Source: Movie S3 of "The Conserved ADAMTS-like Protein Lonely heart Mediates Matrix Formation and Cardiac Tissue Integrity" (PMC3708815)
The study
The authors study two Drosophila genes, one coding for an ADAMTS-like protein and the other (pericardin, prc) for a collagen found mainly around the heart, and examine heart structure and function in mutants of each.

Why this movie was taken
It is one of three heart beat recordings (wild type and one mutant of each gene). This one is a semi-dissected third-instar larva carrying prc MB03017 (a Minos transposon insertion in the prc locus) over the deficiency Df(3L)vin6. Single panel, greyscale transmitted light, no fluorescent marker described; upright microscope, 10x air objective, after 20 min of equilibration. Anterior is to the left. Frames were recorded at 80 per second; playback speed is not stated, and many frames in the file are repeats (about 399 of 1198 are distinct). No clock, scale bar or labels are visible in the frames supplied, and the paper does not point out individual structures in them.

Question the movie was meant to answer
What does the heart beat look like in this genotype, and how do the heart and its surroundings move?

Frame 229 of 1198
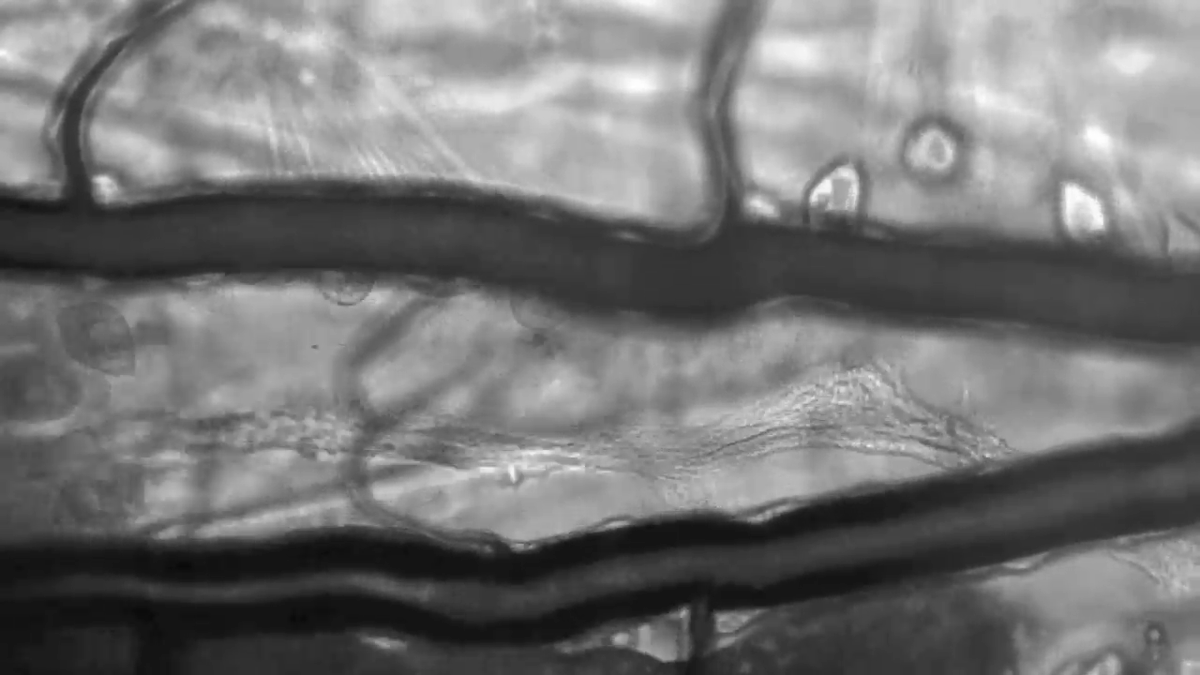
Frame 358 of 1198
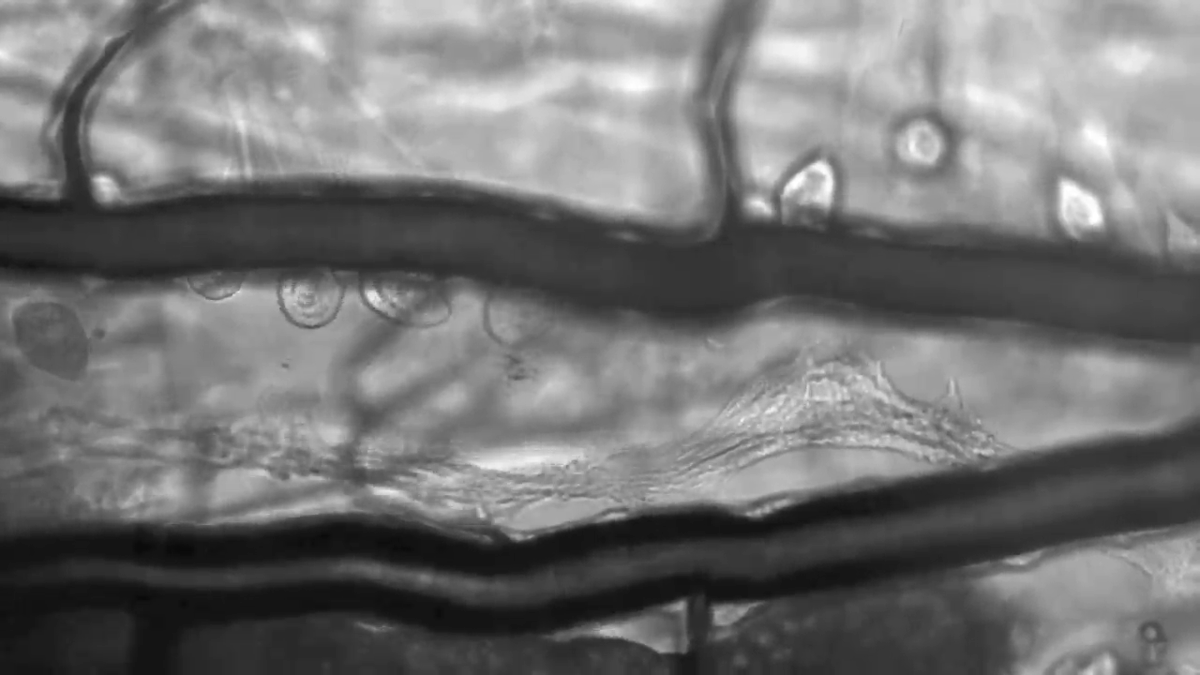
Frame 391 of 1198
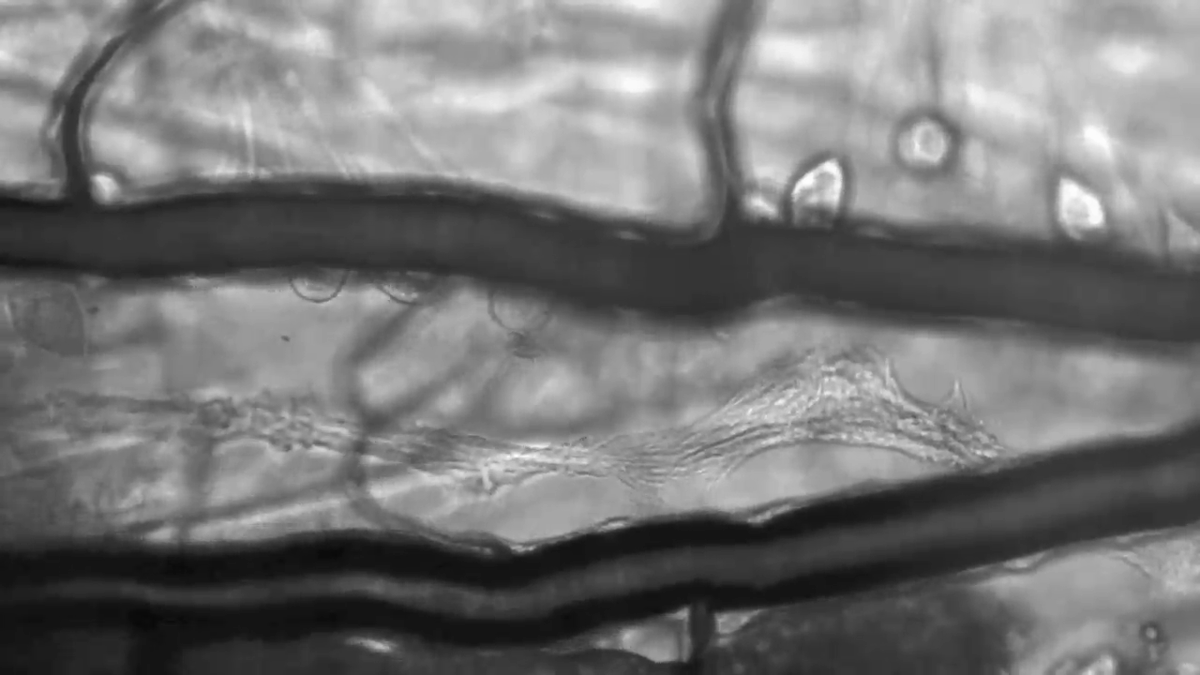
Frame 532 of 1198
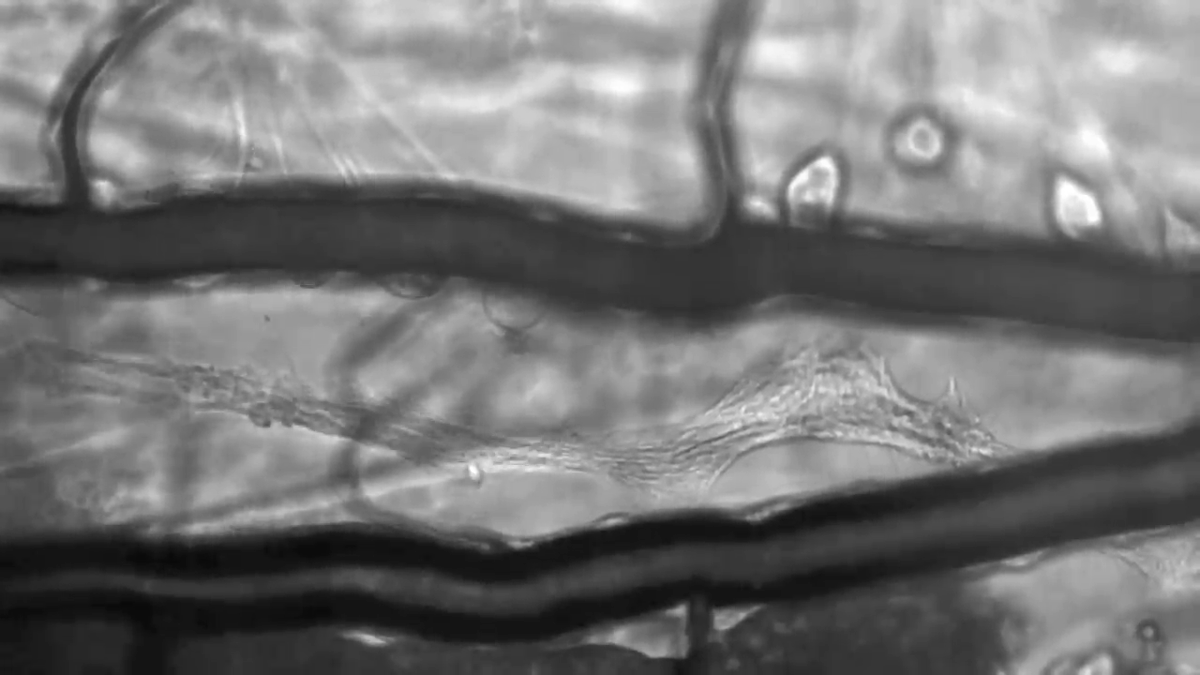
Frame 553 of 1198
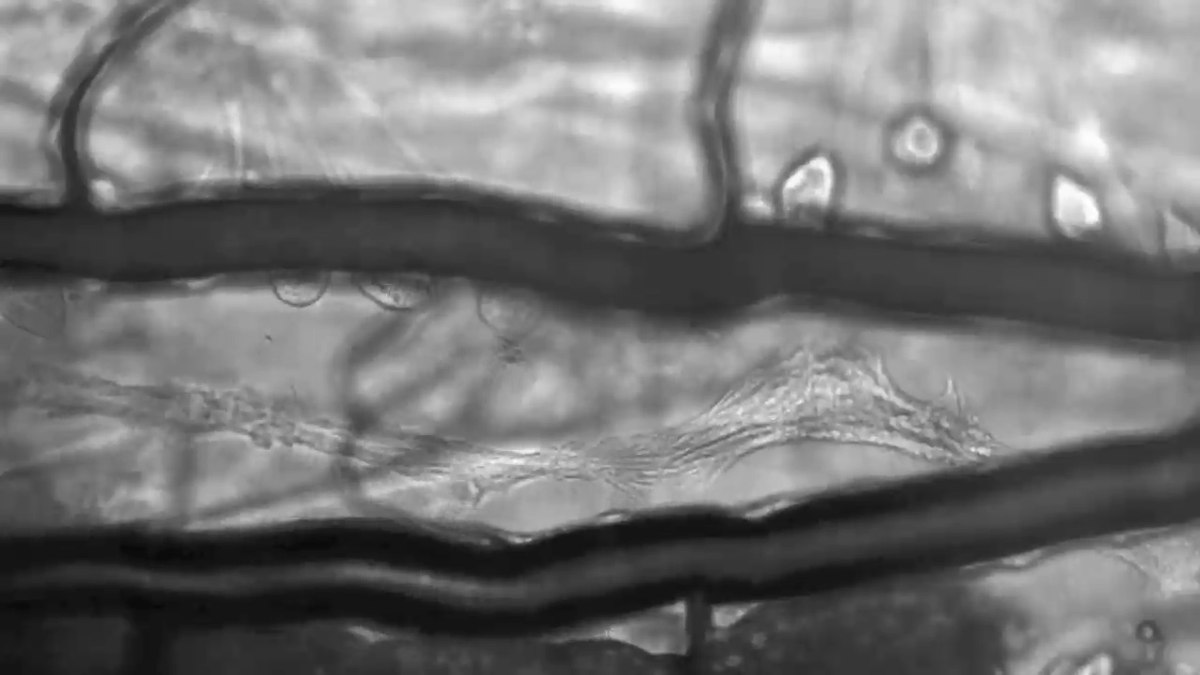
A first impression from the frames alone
The beat stops for about 650 file frames, then returns with nearly the same interval; a second pause starts after frame 1056. Seen: no posterior jerk occurs between about 219 and 873, although jerks before and after come every 43 to 51 frames. Single beats are missing altogether; there is no gradual fading. Inference: the failure probably lies in pacemaking or conduction rather than in weak muscle. A matrix defect would be expected mainly to change mechanics, so whether loss of matrix support or of stretch disturbs rhythm is an open question. Dissection damage in this one larva could also explain it.

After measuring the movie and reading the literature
One mutant larval heart stops, then restarts
In the one dissected fly larva filmed without a heart-specific collagen, the heartbeat stopped for about fourteen beat intervals and then returned at full size and at the old interval; normal larval hearts are also known to pause like this, and the cause here was not tested.

What could not be tested comes first. This is one larva, with no electrical or calcium signal, no second prc movie and only part of the heart in view. Why the beat stopped is therefore open.

The larval fly heart is a muscular tube hung by alary muscles and matrix. In larvae of this genotype the suspension fails and the fibres are reoriented. In the movie the tube looks like a thin cord, and each beat is a quick posterior jerk while the tracheae stay still.

The first reader's observation holds in 1 of 1 prc movie. An index placed where a neighbouring cell appears only during a jerk finds ten beats: five from frame 39 to 219 and five from 873 to 1055. Beats score 17 to 23; nothing in the pause exceeds 5.2, the tail of the last beat. Normal intervals are 42 to 52 file frames (mean 45); the gap is 654, about 14 intervals. The beats on either side are full size. A second gap after 1055 lasts at least three intervals and is cut by the end of the file. Slow anterior pulls run smoothly through the gap, so it is not a freeze or splice. In two quiet stretches the cord only creeps by a few pixels. One measure spoke against this: a systole template matched the slow pulls almost as well as beats, so it was dropped.

Neither of two other heart movies pauses: the longest interval was 1.1 times the median in wild type and 1.3 in loh. Cruder counters gave up to 2.1, apparently from missed beats.

All-or-none loss and return argues against gradual weakening. It does not separate a silent pacemaker, blocked conduction, off-field beating, or electrical activity without contraction.

Such arrests are known. Wild-type larval hearts stop when body muscles contract, when pressed and in hypo-osmotic bath, then restart, and are described as extremely sensitive to dissection stress. HL3 saline does not keep larval hearts beating beyond several minutes. The pulls here hint at a mechanical trigger, but beats are also missing in pull-free stretches, the first missed beat precedes the first pull of the pause, and strong pulls come just before beats at 219 and 873.

The source passages read call the beat pattern dramatically altered and report no pause or rate; the functional figure shows dye output. Other figures, judged by caption, were not opened. Work cited for altered rhythmicity after Prc or Loh disruption was not read.

Verdict: a real pause, one new instance of a known behaviour. That Pericardin loss causes it is possible but unsupported beyond one larva, and the loh larva, with its alary muscles also detached, kept beating.

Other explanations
These overlap, so the figures do not sum to one. 1. prc loss destabilises rhythm (lost suspension, misplaced stretch). For: 0 of 2 other movies pause; alary muscles detached and fibres reoriented in this genotype. Against: 1 larva only; the loh larva, whose alary muscles are also detached, does not pause; wild-type hearts can arrest. Missing test: many prc, heterozygous and control larvae. About 0.12. 2. Saline, dissection damage or decline. For: HL3 salines do not maintain the larval heartbeat for longer than several minutes; the Methods passages read do not name the heart saline. Against: full-size restart at the same interval argues against run-down, not against intermittent failure. About 0.35. 3. Conduction block, with beating outside the field. For: only part of the heart is in view. Against: no transmitted tug in the quiet stretches. Missing test: whole-heart view. About 0.15. 4. Electrical activity without contraction. Missing test: calcium or voltage. About 0.1. 5. The jerk is not the heartbeat. Against: regular near 45 frames, trachea still, and the paper describes contraction along the posterior-anterior axis in this movie. The measured shortening toward a nearly fixed tip rests partly on weak matches. About 0.07. 6. Splice, frozen frames or focus loss. Against: smooth movement through the gap. About 0.02.

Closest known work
Nearest, opened: PMC2932686. Wild-type larval hearts pause for 2-3.5 s during body muscle waves, 18-33 s under local pressure, and periodically for 30-40 s in hypo-osmotic bath, restarting spontaneously; in semi-dissected larvae rare spontaneous body-muscle movements also arrest the heart; painless mutants resist. Same: third-instar larva, semi-dissected in part of those tests, whole-beat pauses, spontaneous restart. Differs, and all that is left as new: one prc/Df larva, no stimulus known, slow pulling without tight linkage. Others opened: PMC9515499, adult Piezo-null hearts arrest under hypotonic stress; PMC11699522, larval heartbeat short-lived in HL3; PMC4758921, dissected larval heart rates around 155-190 per minute, no pause result in passages read; PMC5936059, new prc alleles, no rhythm result in passages read; PMC13542457, mosquito Prc/Loh silencing, which cites Drechsler 2013, Cevik 2019 and Reinhardt 2023 for altered rhythmicity in Drosophila. Cevik and Reinhardt were not found or read, so whether they already score pauses is unknown. Abstract only: PMC4032615, integrin/ilk and arrhythmia in ageing adult flies.

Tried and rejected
Whole-image frame difference mixes slow pulls with beats and merges wild-type beats. Systole-template correlation matched slow pulls at up to 0.68 in the pause and 0.73 in the tail. Region registration jumped at large displacements. The wall tracker lost the cell at beats and near the end. PCA counting failed on loh. The optical-flow part of a check did not finish and is not used. A check failed and was rerun as 38. Pulls as trigger or end of the pause: no consistent order. Gap as a whole number of intervals: 14.5, but SD 3.4 accumulates to about 12 frames over 14 beats, so masked pacemaker and reset cannot be told apart. Slower beating in prc than in wild type (45 against 20 file frames) not claimed, because the movies' time bases are not known to match. Conversion to seconds rejected: if wild type here beat at the published 160 per minute and the time bases match, the gap would be roughly 12 s, an assumption only.

